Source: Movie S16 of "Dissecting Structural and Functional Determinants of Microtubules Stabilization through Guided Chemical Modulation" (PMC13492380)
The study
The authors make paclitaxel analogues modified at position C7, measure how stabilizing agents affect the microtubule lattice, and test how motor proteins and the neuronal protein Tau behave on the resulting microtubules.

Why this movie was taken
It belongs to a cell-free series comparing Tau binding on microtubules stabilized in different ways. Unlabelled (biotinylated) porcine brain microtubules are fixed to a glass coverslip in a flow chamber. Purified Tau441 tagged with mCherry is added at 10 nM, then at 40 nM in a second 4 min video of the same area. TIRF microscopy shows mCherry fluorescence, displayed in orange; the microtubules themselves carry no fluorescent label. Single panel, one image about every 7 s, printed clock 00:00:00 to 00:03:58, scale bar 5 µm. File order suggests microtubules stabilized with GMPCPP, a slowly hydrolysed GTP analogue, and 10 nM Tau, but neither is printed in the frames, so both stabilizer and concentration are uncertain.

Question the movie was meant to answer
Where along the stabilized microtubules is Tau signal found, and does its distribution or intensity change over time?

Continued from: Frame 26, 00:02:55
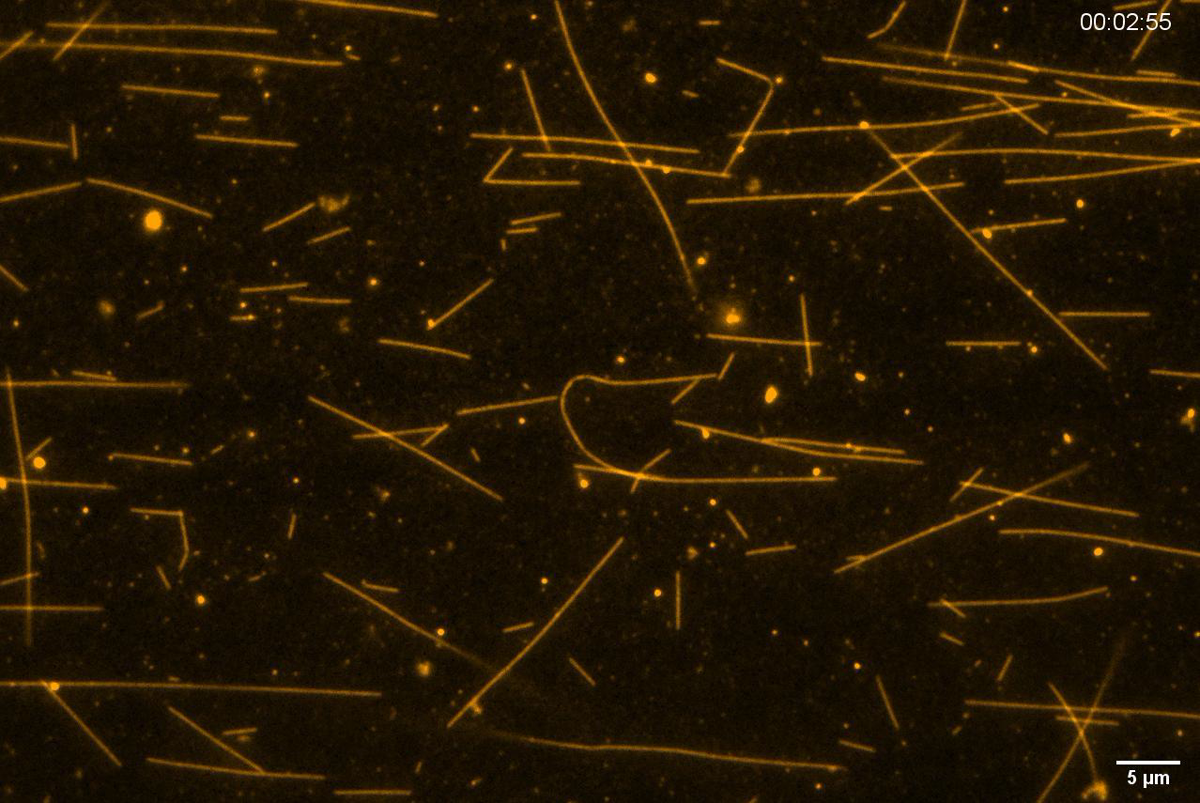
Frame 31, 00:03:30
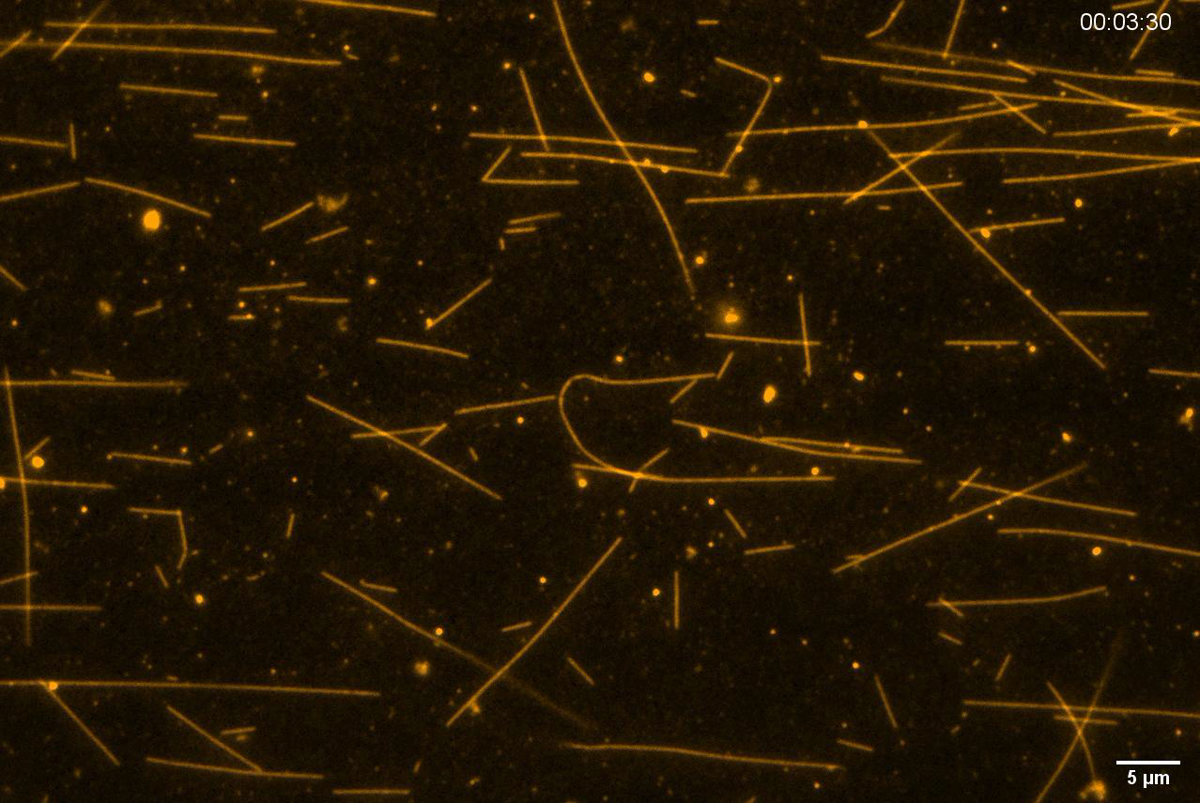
Tau coverage on the anchored microtubules stays at its plateau: their signal is still continuous and fairly even, with no new gaps and no bounded patches. The stabilized lattice and its average Tau load therefore look stable on this timescale, although individual molecules may still be exchanging.

Tether loss continues on the long bottom microtubule. Its visible left end holds through 3:16, then by 3:23 retreats about 6 µm in a single step and stays there at 3:30. Sudden failure of one surface contact would free a whole stretch like this, whereas gradual Tau unbinding would dim it slowly. The new edge is less tapered than before, though, so my earlier argument from taper against a break is weaker here; breakage with the fragment drifting off remains possible unless the stretch reappears.

The loose arm of the crossed pair fluctuates between a diffuse smear and, by 3:30, a clearer straight streak beyond the crossing. This repeat visit to the TIRF layer again shows that Tau remains on it.

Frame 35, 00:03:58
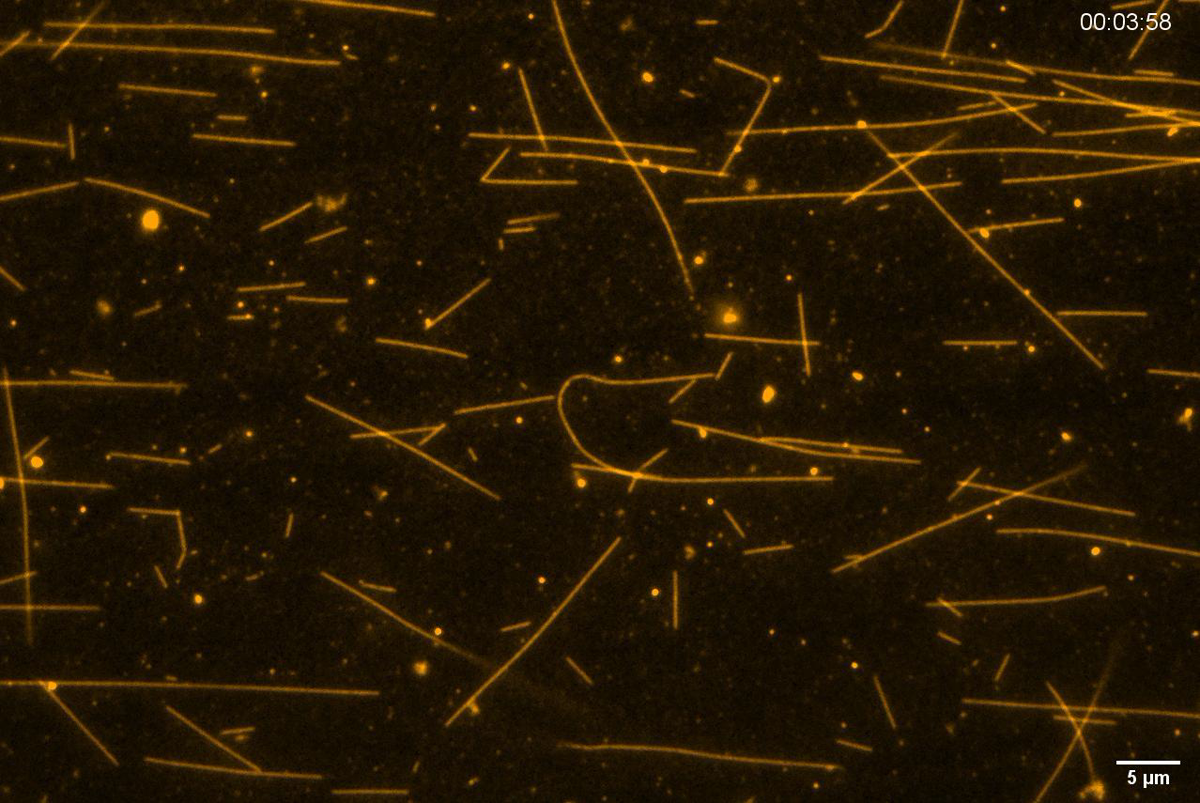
Tau binding ends the movie at the plateau it reached by about 1:10: anchored long microtubules stay continuously and fairly evenly coated, no gaps reopen, and the signal on stretches coated from the start lies within about 10% of its first value. With bare stretches filled and coated ones no brighter, the visible lattice is probably close to saturated at this Tau concentration. A complete coat cannot by itself tell an expanded lattice from a compacted one; the earlier patch growth was the more informative phase.

The remaining changes are in surface attachment. At upper right, a microtubule fragment about 1 µm long keeps its angle through 3:44, swings steeply by 3:51, then relaxes partway back by 3:58 while staying in place. It is probably pivoting thermally about one tether, as so short a filament can turn quickly.

The loose arm of the crossed pair fades after 3:30, nearly disappears at 3:51 and returns as a diffuse smear, again consistent with Tau-coated lattice moving through the TIRF layer. The stretch lost from the bottom microtubule does not reappear, so breakage and lifting remain unresolved.

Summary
Tau441 binds along the outer face of microtubules, so Tau-mCherry shows only Tau-bearing lattice. At 0:00 Tau already coats most filaments, but several long ones carry bounded patches separated by gaps. The file catalogued just before this one shows the same microtubules loading from darkness and ending with these gaps, so this is probably the second, 40 nM video. At 0:07 loosely held microtubules fold toward one side, probably as new Tau solution enters; most recover by 0:28–0:35, as stiff elastic tubes should, with Tau still along them. Background Tau rises, and between 0:14 and 1:10 patches extend from their edges and merge until the dashed long filaments are continuous.

From about 1:10 to 3:58 anchored filaments keep a steady Tau signal, probably from balanced binding and release, although exchange is not resolved. Later changes are mostly in attachment: loose arms fade and return as they move through the TIRF layer, and the long bottom microtubule loses its visible left end, where breakage is not excluded.

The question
Tau lies along essentially the full length of most microtubules, with no lasting enrichment at ends or bends. Its distribution changes early: gaps of up to about 3.7 µm, with about a tenth of the coated signal, close by 1:10. Its intensity on lattice already coated changes by only about 10%, so extra Tau mainly extends the coat. Dimming of loose arms mainly reports height above the glass.

The answer is partial. Gap filling is best explained by Tau spreading over intact lattice, because the same tracks were speckled with Tau in the earlier video. Such patch growth looks cooperative. GMPCPP lattices are reported not to support significant envelopes (PMC13619133), so the assigned stabilizer needs confirming before the pattern is used to judge lattice state.

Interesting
1. Uneven patch growth. The upper-right diagonal is covered by 0:35, the lower-left row only at 1:03, in the same solution. Some filaments shift or lift as they fill, so surface attachment or lattice strain may delay Tau; this is a guess. Imaging labelled tubulin with Tau, and varying tether density, would test it. Checking kinesin access or lattice spacing would show whether the patches are true envelopes.

2. A lasting fold. One microtubule right of upper centre folds sharply early on and keeps that shape to 3:58, while others spring straight. A surface contact probably pins it, but bending damage is possible. Tau shows no obvious break there. Cutting the arm with a laser would test whether it straightens; electron microscopy could reveal lattice defects.

3. Growing off-lattice signal. Detectable spots on the glass roughly double by 1:10, then increase slowly. Tau adsorption or aggregation after new Tau arrives is likely, with moderate confidence; early focus changes and display limits may contribute. Tau-only chambers, mCherry alone and photobleaching recovery would help separate adsorption, aggregation and exchange.

